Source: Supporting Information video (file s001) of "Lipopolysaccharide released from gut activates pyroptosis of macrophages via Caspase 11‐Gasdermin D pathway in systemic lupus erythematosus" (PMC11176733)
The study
The authors ask whether a form of programmed cell death, pyroptosis, occurs in monocytes and macrophages in lupus, using patient samples, lupus-prone MRL/lpr mice and mouse macrophage cell lines, and look for what might trigger it.

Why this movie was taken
It belongs to a time-lapse set in which J774A.1 mouse macrophages were cultured in medium with 20% PBS, 20% serum from healthy C57BL/6 mice, or 20% serum from MRL/lpr mice. The file carries no treatment label, so which of the three conditions is shown is unsure. Single panel, unstained cells, grey-scale transmitted-light view with no fluorescent marker, recorded on a DeltaVision Elite system. The printed clock runs from 0 to about 7 h 18 min; with about 147 distinct frames, this is roughly 3 min per distinct frame (many frames are repeats). Scale bar 25 µm.

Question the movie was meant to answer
Do the shape, surface membrane and integrity of the macrophages change during incubation in this condition, and if so, when and in how many cells?

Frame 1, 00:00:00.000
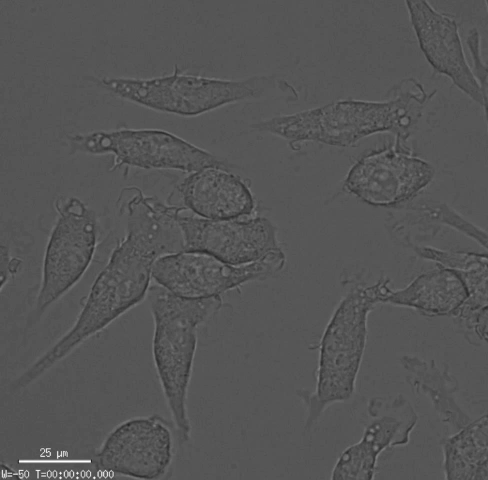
These J774A.1 macrophages are alive, attached and actively exploring their surroundings. Most are stretched into polarised spindles, with a broad ruffling end and a tapering tail. In macrophages generally, Arp2/3-driven actin assembly pushes out such folds, while myosin contraction and adhesion turnover bring up the rear. The curled membrane folds at several cell ends fit that machinery, and the round, clear vacuoles just behind them are probably macropinosomes, fluid gulped in as ruffles close, though a still frame cannot show their origin. Fine spikes along the flanks are probably filopodia or retraction fibres. A few cells are rounder and thicker, and several touch in a central cluster.

The experiment asks whether something in the medium, PBS, healthy serum or lupus-mouse serum (which one is unknown here), breaks this state. In pyroptosis, known from other work, caspases cleave gasdermins, whose N-terminal fragments perforate the plasma membrane; ions and water enter, the cell balloons, and NINJ1 helps the membrane rupture. Apoptosis would instead shrink and fragment the cell.

At this baseline the outlines are continuous, the cytoplasm is granular, and nuclei are discernible in some cells. I see no ballooned, flattened-out ghost cells, so membrane integrity appears intact, although without a permeability dye small pores would go undetected.

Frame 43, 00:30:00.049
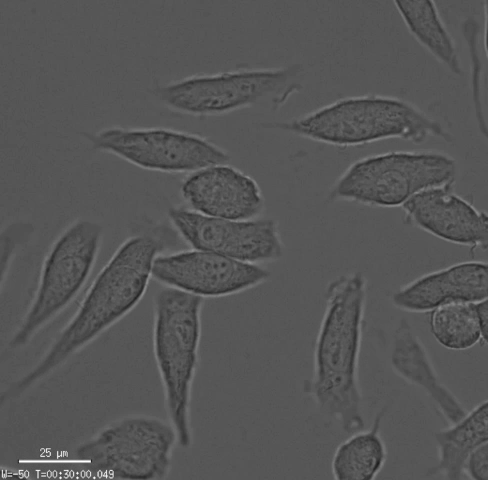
The macrophages have quieted their edges without dying. Between about 3 and 9 minutes most cells pull in their ruffles and spikes and become smooth, compact spindles, while the clear vacuoles shrink or disappear. One cell near the lower edge folds in its broad lamella, leaving a thin tail that is probably a retraction fibre. The speed and breadth suggest a shared signalling or physical cue, such as medium change, cooling or light, that lowers Rac- and Arp2/3-driven actin assembly; a focus shift may hide some thin folds, but the ends themselves retract.

Motility persists: one macrophage crawls in and presses against its oval neighbour, and by 24–30 minutes the tall cell and this newcomer are raising folds again, so the quieting is at least partly reversible. A granular, strongly refractile cell slides in across its neighbours at 3–6 minutes, draws its irregular outline into a sphere by about 21, and settles beside them. It arrives lying over the others, so weak attachment is likelier than rounding for division, though early injury is possible. Elsewhere outlines stay continuous and several nuclei are clear, with no ballooning or lysis.

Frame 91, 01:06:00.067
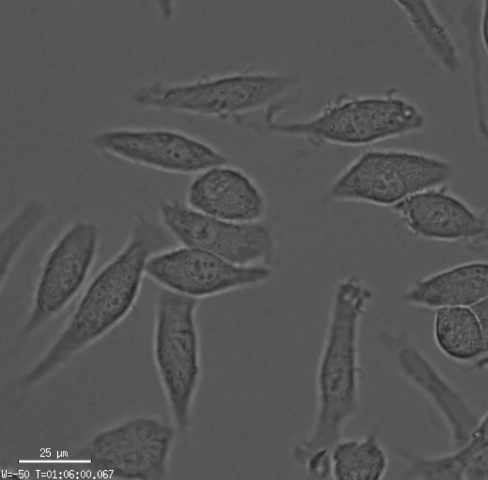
The macrophages are restarting their protrusive machinery, but cell by cell, which supports the earlier view that the quieting was reversible. From 36 minutes, the upper two cells, the one touching a neighbour at the right and the tall macrophage below put out short-lived folds and curled fringes that change between views. This turnover probably reflects local bursts of Rac- and Arp2/3-driven actin assembly. The tall cell protrudes at both ends and narrows between them; at its top, fingers splay at 54 minutes and are gathered into a compact ruffle by 66. Opposing fronts probably compete, so it stretches more than it travels. Its lower end reaches the small cell, which has become ragged-edged.

The central cluster stays smooth and nearly stationary, so recovery is uneven. The rounded cell neither divides nor bursts; it becomes oval and presses against its neighbours, making progressive injury less likely. These retractile folds differ from swelling pyroptotic balloons, and I see no ghost cells.

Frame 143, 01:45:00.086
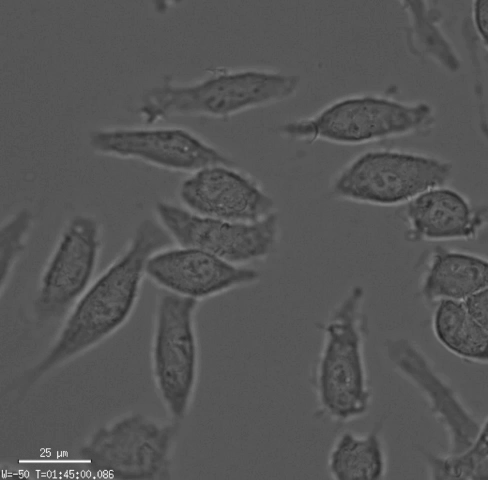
The tall macrophage is resolving its two-way tug by contraction. It shortens as its lower end pulls off the small ragged cell, a contact last seen around 99 minutes and gone by 105. The nucleus and most of the cytoplasm gather in the lower half while the upper arm, after a brief fan at 93 minutes, thins to a narrow tail. Myosin II contraction with adhesion release would probably do this, and the fringe still working at the lower end suggests that front is winning, though the cell has barely travelled.

Protrusive activity has also spread. From about 84 minutes the oval macrophage in the previously quiet cluster grows a ruffling end, and the leftmost complete spindle roughens after a burst of folds at 93; the two lower cluster spindles stay smooth. At the right, one cell draws in its ends and becomes compact, and another blunts its pointed tip. These cells shorten while keeping sharp outlines and dense, granular cytoplasm, so this looks like reshaping, not pyroptotic ballooning; no lysis is visible.

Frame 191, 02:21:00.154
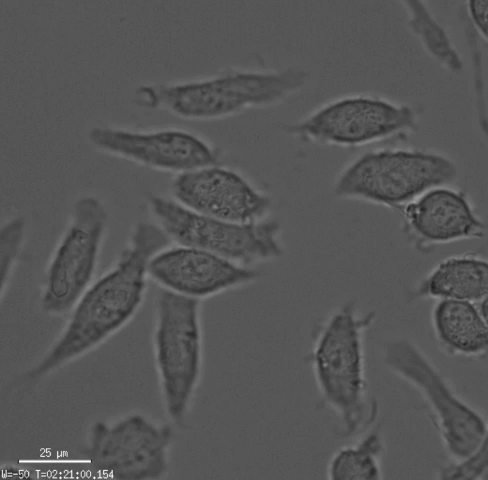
The macrophages are now ruffling vigorously, and some of their folds leave bright vesicles behind. In the leftmost complete spindle a knobbed fold stands out from the upper end at 123 minutes, a bright round vesicle lies inside that end at 126–129, and it is smaller by 132; a looping fold then forms across the cell by 141, probably a dorsal ruffle. The tall cell does something similar: its shortening upper tail carries a bright, round vesicle at 114–117 minutes that fades by 123. Ruffle, then vesicle, then shrinkage fits macropinocytosis, which macrophages perform constitutively (PMC4823870), though sealing is unresolved.

The tall cell's flanks also throw out thin flaps, and small rings sit there at 135–138 minutes. They are mostly gone by 141, so curled ruffles or macropinocytic cups are likelier than pyroptotic bubbles, although brief blebs are possible. Its lower end sends curled folds toward the small ragged cell, which pushes an arm back.

The compact cell at the right cycles folds around its rim. The lower cluster spindles remain quiet. Cell bodies keep their size, granularity and sharp borders; I see no lysis.

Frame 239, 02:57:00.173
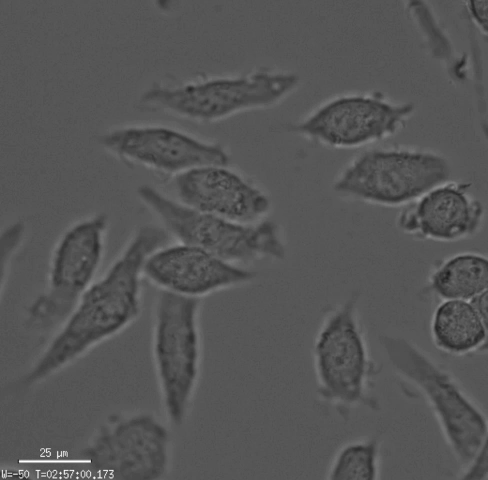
The macrophages now give an ordered sequence from fold to shrinking vesicle, clearest in the tall cell. It draws in its curled lower extension at 147–153 minutes, and a bright, dark-rimmed vesicle nearly 3 µm across sits in that end at 156–159; it dims and narrows to about 2 µm by 171–174 and has almost gone by 177. In macrophages, macropinosomes shrink as ions and then water leave them (PMC9203271), so fluid uptake is likely, although sealing is unresolved. Neither front of this cell has won.

The topmost complete cell follows the same course: it curls dark folds at one end at 153, has a ring there at 156 and a vesicle at 159, then ruffles along its opposite end, where a ring appears at 171. Rac activity probably shifts between competing fronts. The leftmost complete spindle loses its surface loop by 147 minutes, fans its upper end, then draws it in and spreads a thin sheet from its lower end.

The compact cell rounds and carries curled lobes on both sides. Ruffles are likelier, but blebs cannot be excluded. Of the two touching cells below it, the upper blunts its pointed shape and the lower, already rounded, becomes nearly spherical, without obvious swelling. The lower cluster spindles stay quiet, and I see no lysis.

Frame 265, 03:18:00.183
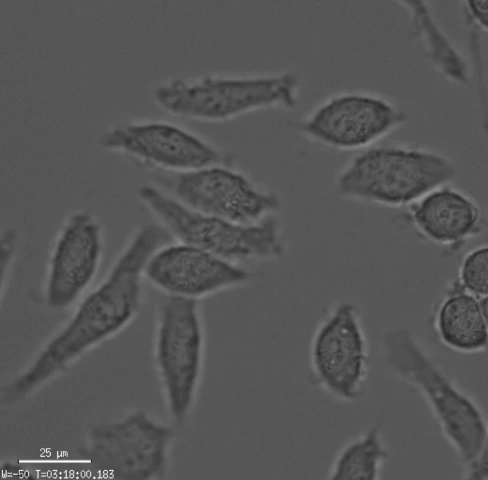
The macrophages are turning ruffles over into what looks like fluid uptake, most clearly in the slanted spindle at the lower right. A flap curls out from its flank at 183 minutes and folds against the body at 186; a bright round vacuole sits in that region at 189–192 and has largely faded by 198. This order is what macropinocytosis predicts: an actin-built ruffle closes, probably through Rac and PI3-kinase signalling, and the vesicle then shrinks as it matures, although it could also have left focus.

The long slanted spindle of the lower cluster, quiet until now, fills out its thin lower tail into a broad arm, from roughly 3–4 to 7 µm wide. Cytoplasm moving into a better-adhered protrusion would do this.

The compact cell at the right replaces its lobes with thin spikes and a hooked flap, then is nearly smooth by 198 minutes without swelling, strengthening the case for ruffles over pyroptotic bubbles. The tall cell also carries folds over its upper surface. The leftmost complete spindle curls up its lower sheet and withdraws it by about 192 minutes, so that front did not hold. Of the two touching rounded cells, the upper briefly tapers and then shifts away. Outlines and granular cytoplasm persist; I see no lysis.

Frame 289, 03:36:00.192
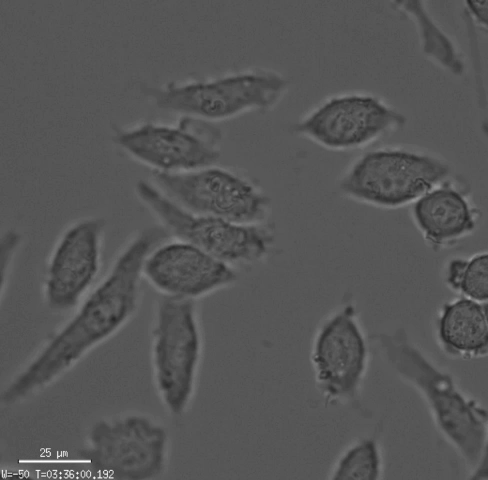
The macrophages keep turning ruffles into what look like fluid-filled vesicles, and the sequence now recurs in several cells, strengthening the macropinocytosis reading. The topmost complete cell has dark curls at one end at 198 minutes, then a round, clear vesicle there at 201–207. The tall cell curls a fold low on its flank at 201, holds a bright vesicle at its lower end at 207–210, and by 216 has lost it and carries fresh folds there. The slanted spindle at the lower right again shows a vacuole beside ruffles. Actin-driven cup closure probably underlies this, though closure itself is not resolved.

The leftmost complete spindle throws up a loop, narrows it into a knob, broadens it, then tapers again within about 15 minutes, so the front is not stabilised. The compact cell moves spikes and folds around its rim without swelling. The upper touching round cell has a new lobed cluster at 213–216; ruffles or blebs are both possible. In the lower cluster the vertical spindle stays quiet, but the slanted one keeps its broadened arm and raises a small fold on its flank at 213. I see no lysis.

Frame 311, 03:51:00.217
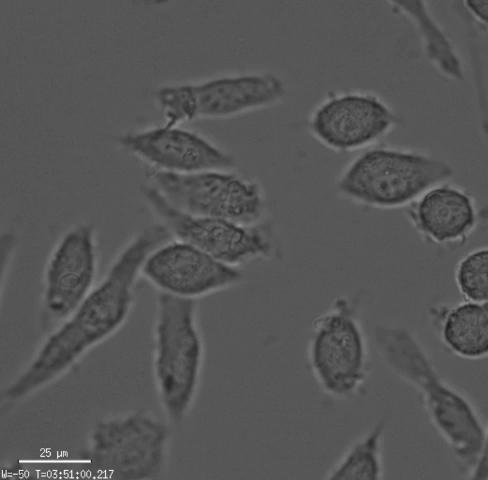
The macrophages are again dismantling protrusions within minutes, which helps settle the lobes left open at 216 minutes. The upper touching round cell draws its lobes in by about 219 and has a nearly smooth edge by 222, without ballooning, so they were reversible ruffles or blebs, not a step toward rupture. Its lower neighbour then sends out a thin, branched process at 228.

Retraction is strongest in the topmost complete cell. It stretches a thin arm at 219, then packs it into dark folds by 228–231, when a fine projection reaches the cell below; actomyosin contraction with adhesion release probably does this, and the touch may be incidental. The cell below folds up its flap and becomes a smooth spindle. The tall cell wavers a tip extension, then shortens into a folded oval. The upper right cell withdraws its tapered ends and rounds.

The slanted spindle's bright vacuole fades, consistent with macropinosome shrinkage or focus. The lower cluster spindles stay quiet; granular cytoplasm and sharp borders persist, and I see no lysis.

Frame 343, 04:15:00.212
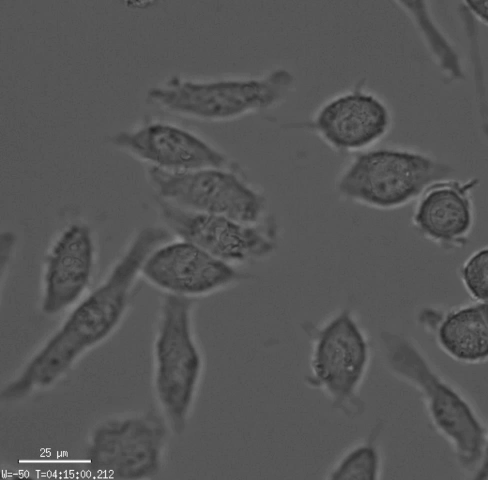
The macrophages keep building and dismantling membrane folds while their bodies hold their volume, and the loops that might pass for pyroptotic bubbles again prove short-lived. The compact cell carries hooked flaps at 234–240 minutes, looped lobes on several sides at 246, then a long fold wrapped along one side with a spike at 255; its nucleus stays clear and its rim sharp. The lower touching round cell loses its branched process by about 240, extends a ring-like loop at 252, and by 255 that loop has become a small, dense knob. Collapse within 3 minutes suggests a curled ruffle or cup folding up, though a bleb is possible.

Shapes diverge meanwhile. The upper right cell rounds further, trailing a thin, probable retraction fibre, whereas the once thick, oval macrophage near the top of the cluster now lies thin and pale with its dark rim nearly lost; its contents stay visible, so spreading is likelier than lysis. The slanted cluster spindle raises flaps along its lower arm at 240–252, while the vertical one stays quiet.

The topmost cell unpacks its dark folds, re-elongates and fans its opposite end by 252–255. Its contact with the cell below is gone by 234, so the touch was probably incidental. The tall cell tapers at its ends again. I see no lysis.

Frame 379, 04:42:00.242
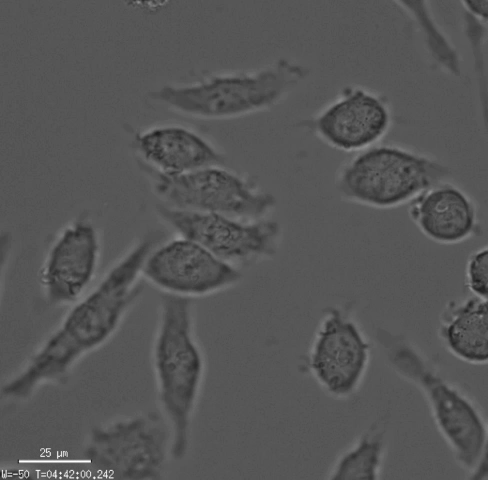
The macrophages strengthen the case for ruffle-driven fluid uptake, now with a fuller sequence in the tall cell. Folds curl from its lower flank at 261 minutes, a ring-like fold forms at 264, bright, dark-rimmed vesicles sit there at 270-273, and they have nearly gone by 279 as ruffling shifts to its upper end. Cups probably seal into macropinosomes that then shrink, though pinching-off is unresolved.

The compact cell gathers its membrane toward one side: a dark flap at 273 becomes a knot beside a bright indentation at 279, then a small knob at 282. The body stays the same size and sharply bounded, which argues against pyroptotic ballooning. The cell below the topmost one extends knobbed ends at 264, then contracts into a compact oval.

The vertical spindle below the cluster, previously quiet, steadily lengthens its lower end by roughly 9 µm, probably a slow, better-adhered protrusion. I see no lysis.

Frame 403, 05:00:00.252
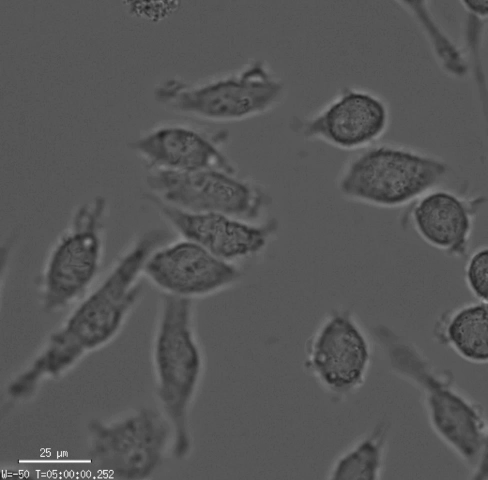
The macrophages give further strong evidence for ruffle-driven fluid uptake, with the same sequence in three cells. The cell below the topmost one throws out a dark flap at 291 minutes, encloses ring-like spaces there at 294, and holds a bright vesicle nearly 3 µm across at 297 that is still unshrunken at 300. The leftmost complete spindle smooths its ruffled lower end, curls its upper end at 294, shows a bright vesicle at 297, and by 300 keeps it, slightly dimmer, beneath a newly extended arm. Rac and PI3-kinase activity has probably switched ends. The tall cell's side loop at 291 folds down at 294–297, and by 300 a bright vesicle about 2 µm wide lies just inside that flank, which favours a closing ruffle over a bleb. Cup sealing remains unresolved.

The compact cell cycles spikes, hooks and loops while its body stays the same size.

A coarse, granular body slides further into view at the upper edge. It could be a damaged cell or aggregate, but is too incomplete to judge. Among the complete cells, I see no ballooning or lysis.

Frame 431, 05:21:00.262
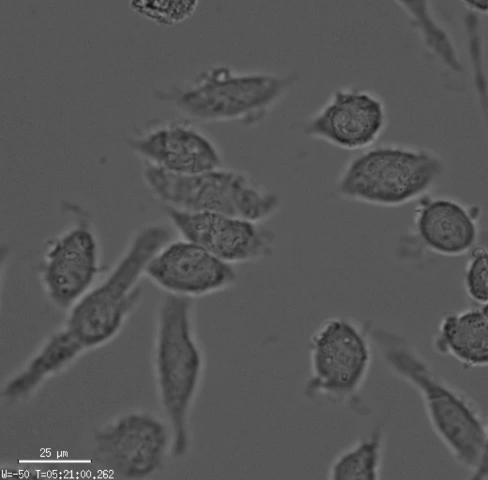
The macrophages keep moving their ruffling between sites, while one round cell now holds its lobes unusually long. The lower touching cell raises lobes on one side by 306 minutes, shows rings there at 309, and keeps a dense cluster from 315 to 321. Persistent ruffles are likely, but blebs from locally weakened cortex are possible; its sharp rim and granular cytoplasm do not suggest rupture.

The compact cell offers a contrast: its branched fringe fades by 309, a ring at 315 becomes a knot at 318, and mostly a thin sheet and small knobs remain at 321, with the nucleus still clear. The topmost cell loses its ringed ruffle by 309 and builds another toward its opposite end by 318–321, probably as Rac activity shifts. The leftmost complete spindle pulls in its upper arm and becomes oval by 315, and the broad cell at the lower edge gathers its ragged lamella, probably through myosin contraction.

The granular body remains cut off and unresolved. Among complete cells, I see no ballooning or lysis.

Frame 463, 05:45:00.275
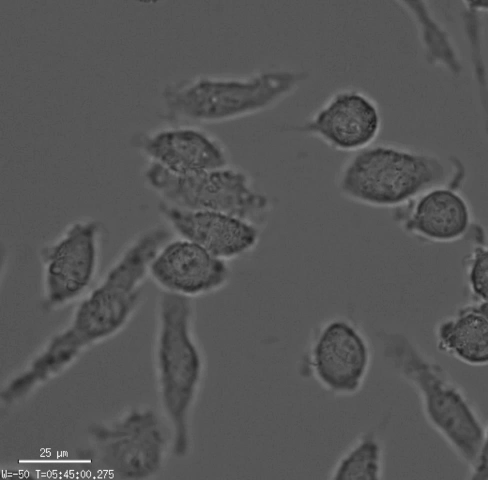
The macrophages keep recycling their membrane while another cell starts to round. In the lower cluster, the lens-shaped macrophage beside the tip of the slanted spindle begins to draw in its pointed ends, shortening from about 28 to 25 µm by 345 minutes while staying dense and sharply bounded; myosin contraction with adhesion release is probable. The slanted spindle itself, already rough along its lower arm, becomes rough-edged on its upper arm too by 342–345, as does the spindle at the lower right, probably through new local actin assembly. The tall cell packs its lower folds into a dense knob by 333, then draws this in to become a nearly smooth oval.

The compact cell extends a long spike at 330 and a thin, wavy process at 333. A dark-rimmed ring at 342 is gone 3 minutes later, while a curved arm reaches beside the broad cell above. Its body does not swell and its nucleus stays clear, so a curled ruffle is likelier than a pyroptotic bubble. The lower touching cell's persistent lobes loop out, condense and spread again, which favours active ruffling over static blebs.

The topmost cell loses its ringed ruffle and holds a bright vesicle in its opposite end by 345, possibly a macropinosome. The granular body has almost left, unresolved; I see no lysis.

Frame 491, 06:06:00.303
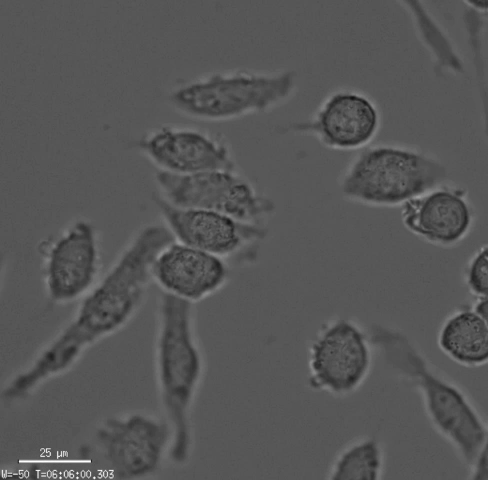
The macrophages resolve the longest-lived lobes as reversible protrusions, not a step toward rupture, while one cluster cell keeps rounding. The lower touching round cell still carries ragged lobes at 351 minutes, draws most of them in by 354, and is nearly smooth from 360 to 366 with a sharp rim, granular cytoplasm and no swelling. Cortical actomyosin probably reabsorbs the membrane, although whether the lobes began as ruffles or blebs remains unsettled.

The lens-shaped cluster cell, now a short oval, pulls in its last pointed end and shortens from about 25 to 22 µm. A darker rim suggests it is also thickening, so it is probably contracting and loosening its adhesion rather than taking on water, but mitotic entry or early stress could look alike.

The tall cell raises short spikes and knobs along one flank from 354 and keeps them there, so its rounding was a pause. The compact cell withdraws its curved arm by 360. Its lower-edge loop at 351 thickens into a lobe by 360, and a bright vesicle lies near that edge at 363 but is gone by 366, fitting brief macropinocytosis. In the cluster, the spindle just above the oval cell now spreads a thin sheet from one end. I see no ballooning or lysis.

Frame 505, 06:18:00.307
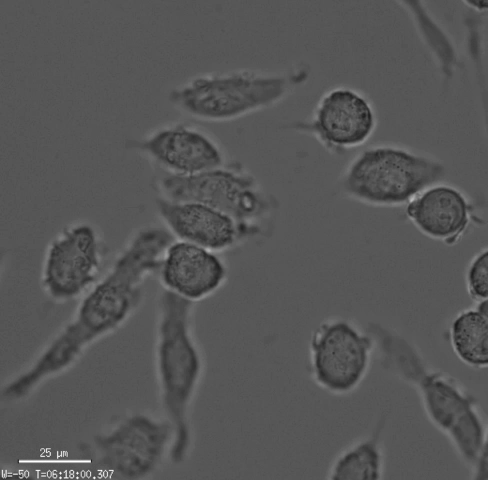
The macrophages show probable fluid uptake in a crowded cluster cell, the flat one two above the oval cell. Small ringed folds work at its ragged end from 369 minutes, a dark ring stands out at 375, and a bright, dark-rimmed vesicle several micrometres wide sits there at 378. A ruffle probably closed around fluid, though sealing is unresolved. Its neighbour just above the oval cell gathers its newly spread sheet into a dark knob, so that front did not hold.

The tall cell thins its flank knobs into spikes by 372 and is mostly smooth by 378, with one small looped fold left, so those knobs were reversible too. The compact cell pushes a branched fringe outward at 369, condenses it into a dark knob by 372–375, then draws it in while spikes and a flap rise on the opposite side. Local actin assembly has probably switched sides; its nucleus stays clear and its body does not swell.

The lower touching round cell stays largely smooth and sharply bounded. I see no ballooning or lysis.

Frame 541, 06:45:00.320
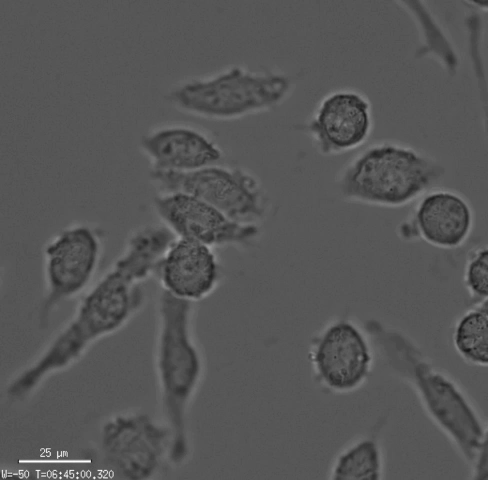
The macrophages keep cycling membrane through ruffles and probable fluid uptake, and the oval cluster cell completes its rounding. It goes from about 20 µm long to a near sphere roughly 17 µm across by 405 minutes, with a thick dark rim and a bumpy surface pressed against its neighbours. It gathers in rather than swells, so contraction and lost adhesion are likelier than pyroptotic ballooning; mitotic entry or stress remain possible.

The tall cell gives another ordered sequence. Spikes and folds work along its flank from 381 to 390 minutes, a ringed vesicle a few micrometres wide lies just inside that side by 393–396, and it shrinks through 399 to a small dot by 405. This fits a macropinosome losing fluid as it matures, though sealing is unresolved. The flat cluster cell's large vesicle is gone by 381, so it may have been a cup that reopened.

The compact cell swings its protrusion around the rim: a fringe on its outer side at 387–390 gives way to a branched, looping fringe underneath by 396–399, then to one small knob at 405. Actin assembly has probably changed sites; the body stays round without swelling. The topmost cell pulls in its long tip by 396, while the leftmost spindle grows a new tail by 405. I see no ballooning or lysis.

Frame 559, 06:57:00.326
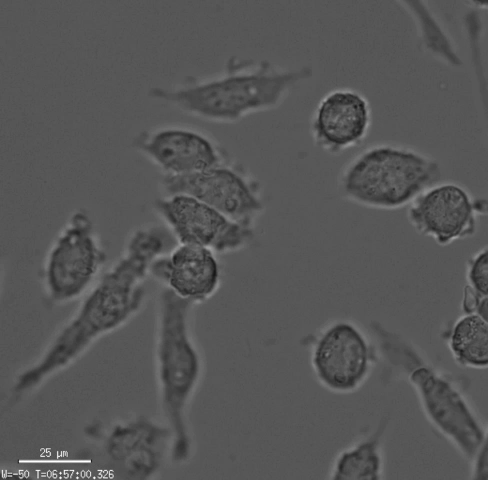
The macrophages are still switching fronts and closing membrane folds, but one new clear lobe needs watching. It appears between the two touching round cells only at 417 minutes, thin-rimmed and several micrometres long. A curled ruffle is possible, but so is a bleb where membrane has detached from the cortex. Both cells stay granular and sharply bounded, so it does not yet indicate pyroptotic ballooning.

The compact cell goes from nearly smooth at 408 minutes to spiky at 411, carries looped lobes at 414, then rearranges them into a fringe with a knob opposite by 417; its body does not swell. The leftmost complete spindle pulls in its new tail while a knobbed upper end grows over a bright vesicle, probably as Rac activity and myosin contraction swap ends. The topmost cell re-extends both tips by roughly 7 µm each.

Dark-rimmed rings in the flat cluster cell and at the lower-right spindle's end are probably macropinocytic cups or vesicles. I see no lysis.

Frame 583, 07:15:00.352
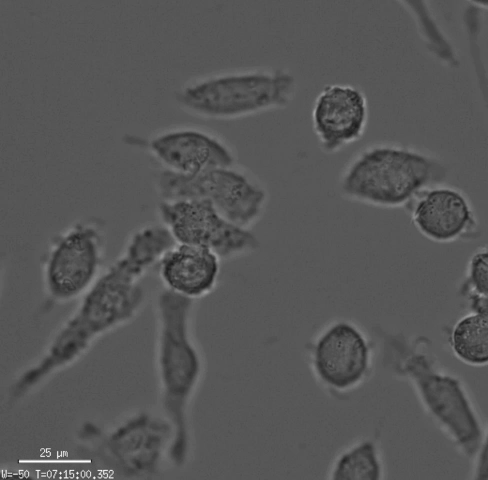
The macrophages resolve the clear lobe as transient, so it was not the start of pyroptotic ballooning. It is hard to make out by 423 minutes, and by 435 small dark folds lie between the two round cells, which stay granular and sharply bounded; a curled ruffle or a reabsorbed bleb both fit.

Retraction now dominates in the topmost complete cell. Its surface fold stands up at 420 and is largely gone by 426, then both tips draw in and the cell shortens by roughly 15 µm, probably through myosin contraction and adhesion release. The leftmost complete spindle takes in its knobbed end by 426 and raises fine spikes there by 432-435. The compact cell reduces its fringe to a nearly smooth rim without swelling.

The lower-right spindle's dark ring is gone by 420, so it was probably a short-lived cup. In the cluster, the cell just above the oval one looks flatter and less sharply outlined by 435. Its granules remain, making spreading likelier than lysis, which I do not see in any cell.

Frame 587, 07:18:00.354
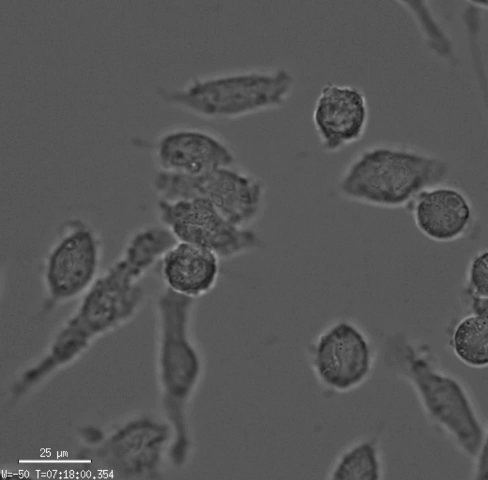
The macrophages end the recording alive and still reshaping their surface, although several now have a different shape. The leftmost spindle swaps its fine spikes for a thin looped fold over a bright vesicle. The cell below the topmost one packs its surface loop into a small bright, dark-rimmed vesicle and pulls in its pointed end, leaving a faint, probable retraction fibre. Both fit ruffles folding into macropinosomes, though sealing is unresolved. The topmost cell re-extends one tip by several micrometres, so its contraction was reversible. The lower-right spindle collapses its loop into dark knobs.

The flattened cell above the round cluster cell keeps its granules and shows a clear edge, which supports spreading over lysis.

Over about 7 h 18 min, I saw no complete macrophage balloon or lyse; the lobes and rings that could pass for pyroptotic bubbles repeatedly came and went. In macrophages imaged through pyroptosis, movement and ruffling stop as the gasdermin D pores open, minutes before lysis (PMC5682879), so continued surface movement argues against extensive pore formation here. Small or repaired pores, later death and the treatment itself remain undetermined without a permeability dye, longer imaging or a label.

